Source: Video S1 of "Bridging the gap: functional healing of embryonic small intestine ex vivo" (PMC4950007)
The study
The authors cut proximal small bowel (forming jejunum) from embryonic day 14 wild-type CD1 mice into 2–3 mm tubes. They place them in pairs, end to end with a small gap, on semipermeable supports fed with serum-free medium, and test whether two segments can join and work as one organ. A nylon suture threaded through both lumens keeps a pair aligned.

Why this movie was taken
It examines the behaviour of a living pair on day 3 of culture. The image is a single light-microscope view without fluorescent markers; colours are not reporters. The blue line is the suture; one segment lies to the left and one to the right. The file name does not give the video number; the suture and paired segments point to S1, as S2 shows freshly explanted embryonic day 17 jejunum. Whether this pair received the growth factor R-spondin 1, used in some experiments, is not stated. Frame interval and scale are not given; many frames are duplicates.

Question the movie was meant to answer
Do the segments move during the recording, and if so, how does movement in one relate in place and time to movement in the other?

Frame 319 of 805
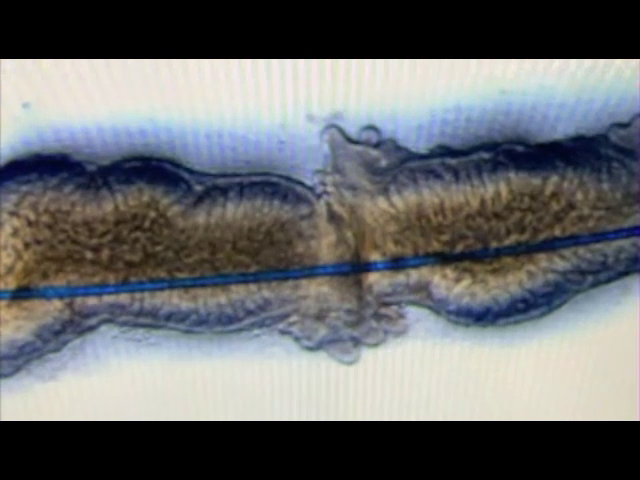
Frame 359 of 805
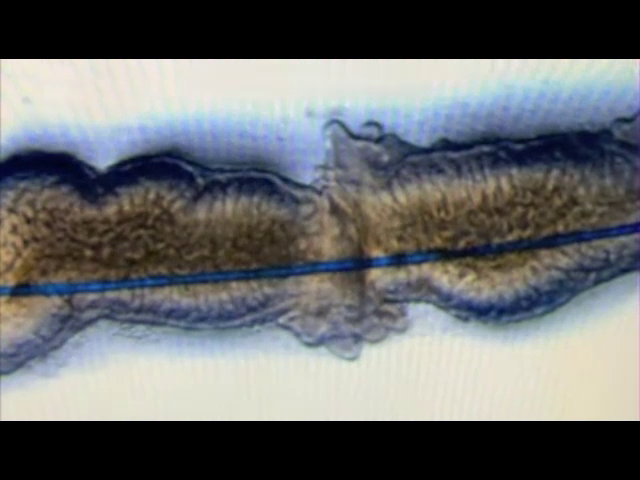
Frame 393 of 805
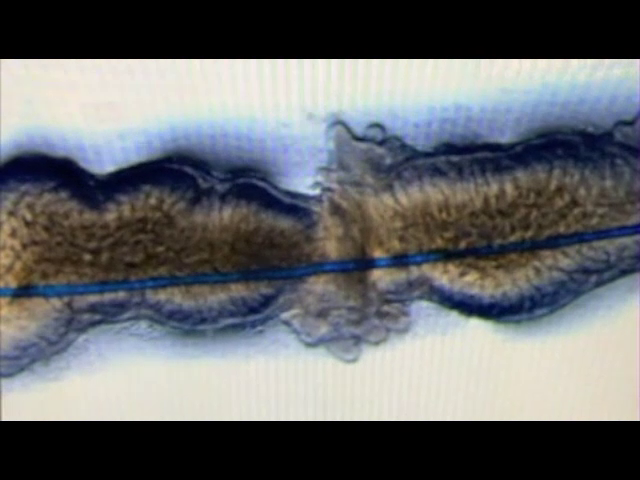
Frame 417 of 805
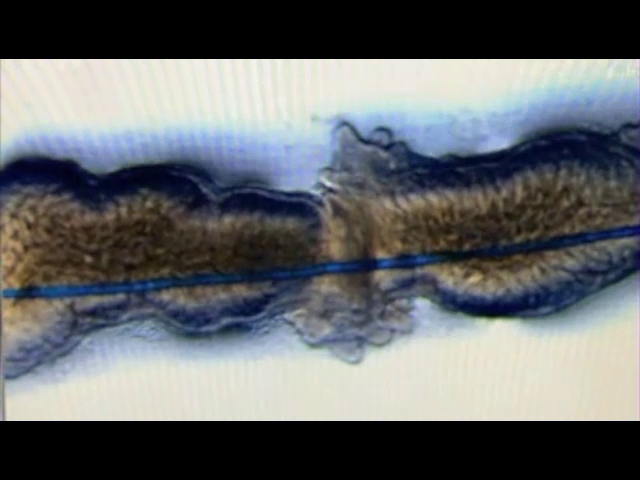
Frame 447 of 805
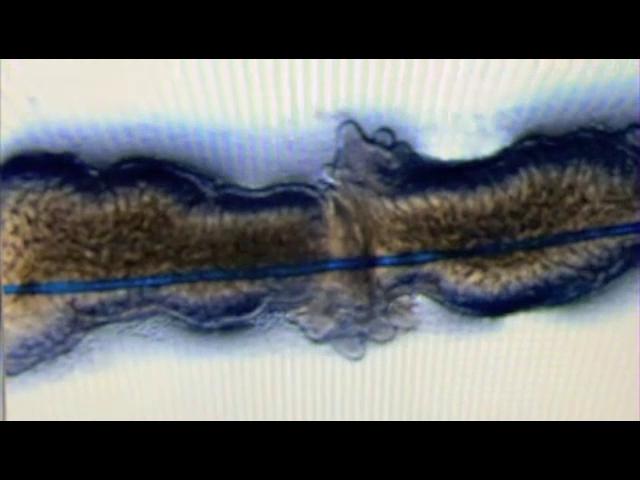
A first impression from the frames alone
If onset is counted as first activity anywhere, the two segments start nearly together twice in a row, which challenges the independent-rhythm conclusion. The summary compares starts beside the join only. By first movement anywhere, the right starts near 91, 345 and 575, and the left near the movie's start, between about 320 and 343, and near 570. The last two episodes are then close in time in both segments, although in the third the active sites are at opposite, distant parts of the pair. A wave through the join would not give that, but a common influence could: stretch passed along the collar or suture, temperature, the medium, or weak coupling that pulls the rhythms together after the first cycle. Chance remains quite possible with so few cycles. The finding matters because the answer to the movie's main question depends on how onset is defined.

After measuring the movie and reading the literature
Joined gut pieces' shared starts not shown
In one film of two joined pieces of embryonic mouse gut, the pieces start contracting together twice in a row under only 12 of 280 ways of timing the starts, no more than shifted timings give, though three cycles cannot rule out a weak link.

The deciding tests, an unjoined or cut pair and a long recording, are not available. What follows concerns one pair over three cycles.

The movements are real. After drift correction, main contractions are 9-34 px against noise below 1 px. In the third episode the left dome and the far right upper wall begin within a few frames of each other, at about 573 and 577, as the first reader saw.

The second episode is different. The left cleft begins at about 313-325 and right sites nearer the join at about 345-373, near the reader's values. But the far right upper wall, which defined the right start in the third episode, also contracts in the second: from about 273, peaking at 319, by 15 px against 12 px later. Counted in both, the right leads the cleft by 40-52 frames of a cycle of roughly 240.

I then varied the rule: which sites, how large a movement, how onset is defined and where episodes divide. Both episodes fall within 25 frames under 12 of 280 rules; the third alone does so under 54 and the second alone under 18. Consistent rules giving two close starts therefore exist, contrary to my first draft, but they are few and use either the unstable lower neck trace or faint left movements of about 7 px. Shifting the right events in time gives as large a share with p = 0.27, and 44% of shifts produce at least one such rule. One result points the other way: the best rule matches within 4 frames, which only 4.8% of shifts equal. I treat that as a weak hint. Segment-wide correlation at zero lag is 0.33, p = 0.15, and two unlinked rhythms that line up once tend to line up again.

A view jerk before the third episode moves the picture border too, so it is probably the camera. In Video S2 a single uncut segment has several start sites, as in uncut chick jejunum, so first activity anywhere is a loose measure.

The source text and Figures 1 and 2 describe waves crossing the join, without onset timing or unjoined motility controls. Fused chick organoids do synchronise, so weak coupling is plausible. Seen: one close start in two episodes. Untested: coupling, its mechanism, and independence. The claim of two joint starts in a row fails under most definitions.

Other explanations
1. Weak coupling through the join, or stretch along collar or suture (about 0.18). For: the 4.8% result above; similar cycle lengths; tissues touch; the paper shows peripherin+ fibres across a fused pair; fused chick organoids synchronise. Against: most rules give unequal onsets, with medians of -32 to +49 frames in episode 2 and -34 to -94 in episode 3, by site set. Needs a cut-join control and long recordings; neither exists here.

2. Common disturbance: dish bump, temperature, medium (about 0.04). For: a view shift of about 20 px at frames 515-565, just before episode 3. Against: the left border of the picture moves with the collar (dark column 6 to 0 as offset falls 6.8 to 2.1 px), indicating camera motion. Temperature and medium are untested.

3. Tracking, focus or drift artefact as the source of the movements (about 0.02). Against: movements far exceed noise, are the same with and without suture correction, and visible by eye.

4. A wave passing through the join as the cause of the close starts (about 0.03). Against in 1 of 1 close episode: first sites are x~150 and x~552, either side of the join at x~350.

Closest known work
Nearest opened: PMC12373395 (fusion section read). Chick hindgut organoids with different rhythms synchronise after fusion (n = 3 pairs) or when bridged by smooth muscle. Same idea; differs in species, tissue and in having before/after calcium traces. Nothing is left as new here beyond an untested hint in mouse segments.

PMC4950007 (source, opened): same movie; claims transmission across the join.

PMC5319669 (opened, passages): many wave start sites in uncut E9 chick jejunum and ileum, with waves annihilating. Same multi-site pattern; no joined segments.

PMC9465477 (opened): simulation of many start sites from random firing with refractoriness; no joined segments.

PMC6485323 (opened, passages): same group's single explants; no paired timing in the passages found.

PMC4740389 and PMC8874353: seen only in search results, not opened.

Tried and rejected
Phase correlation for drift locked onto static moire and picture blocks; replaced by template matching. Whole-segment fractions gave no clean onset. The earliest-column sweep gave a few double matches, at 50% onset: 0 and +4; -18 and -14. Its episode 2 starts there sit at or near the window edge (205-223) and the right ones are the tail of episode 1, so I replaced it with episodes set by peak time. My earlier statement that no consistent rule gives two close starts was wrong and is withdrawn: 12 of 280 do. The lower neck trace is unreliable for onset: its episode 3 onset ranges from 479 to 601 with the definition because it re-expands first. A camera shift before episode 3 was considered as a trigger. Playback rate is unknown, so no seconds are claimed.

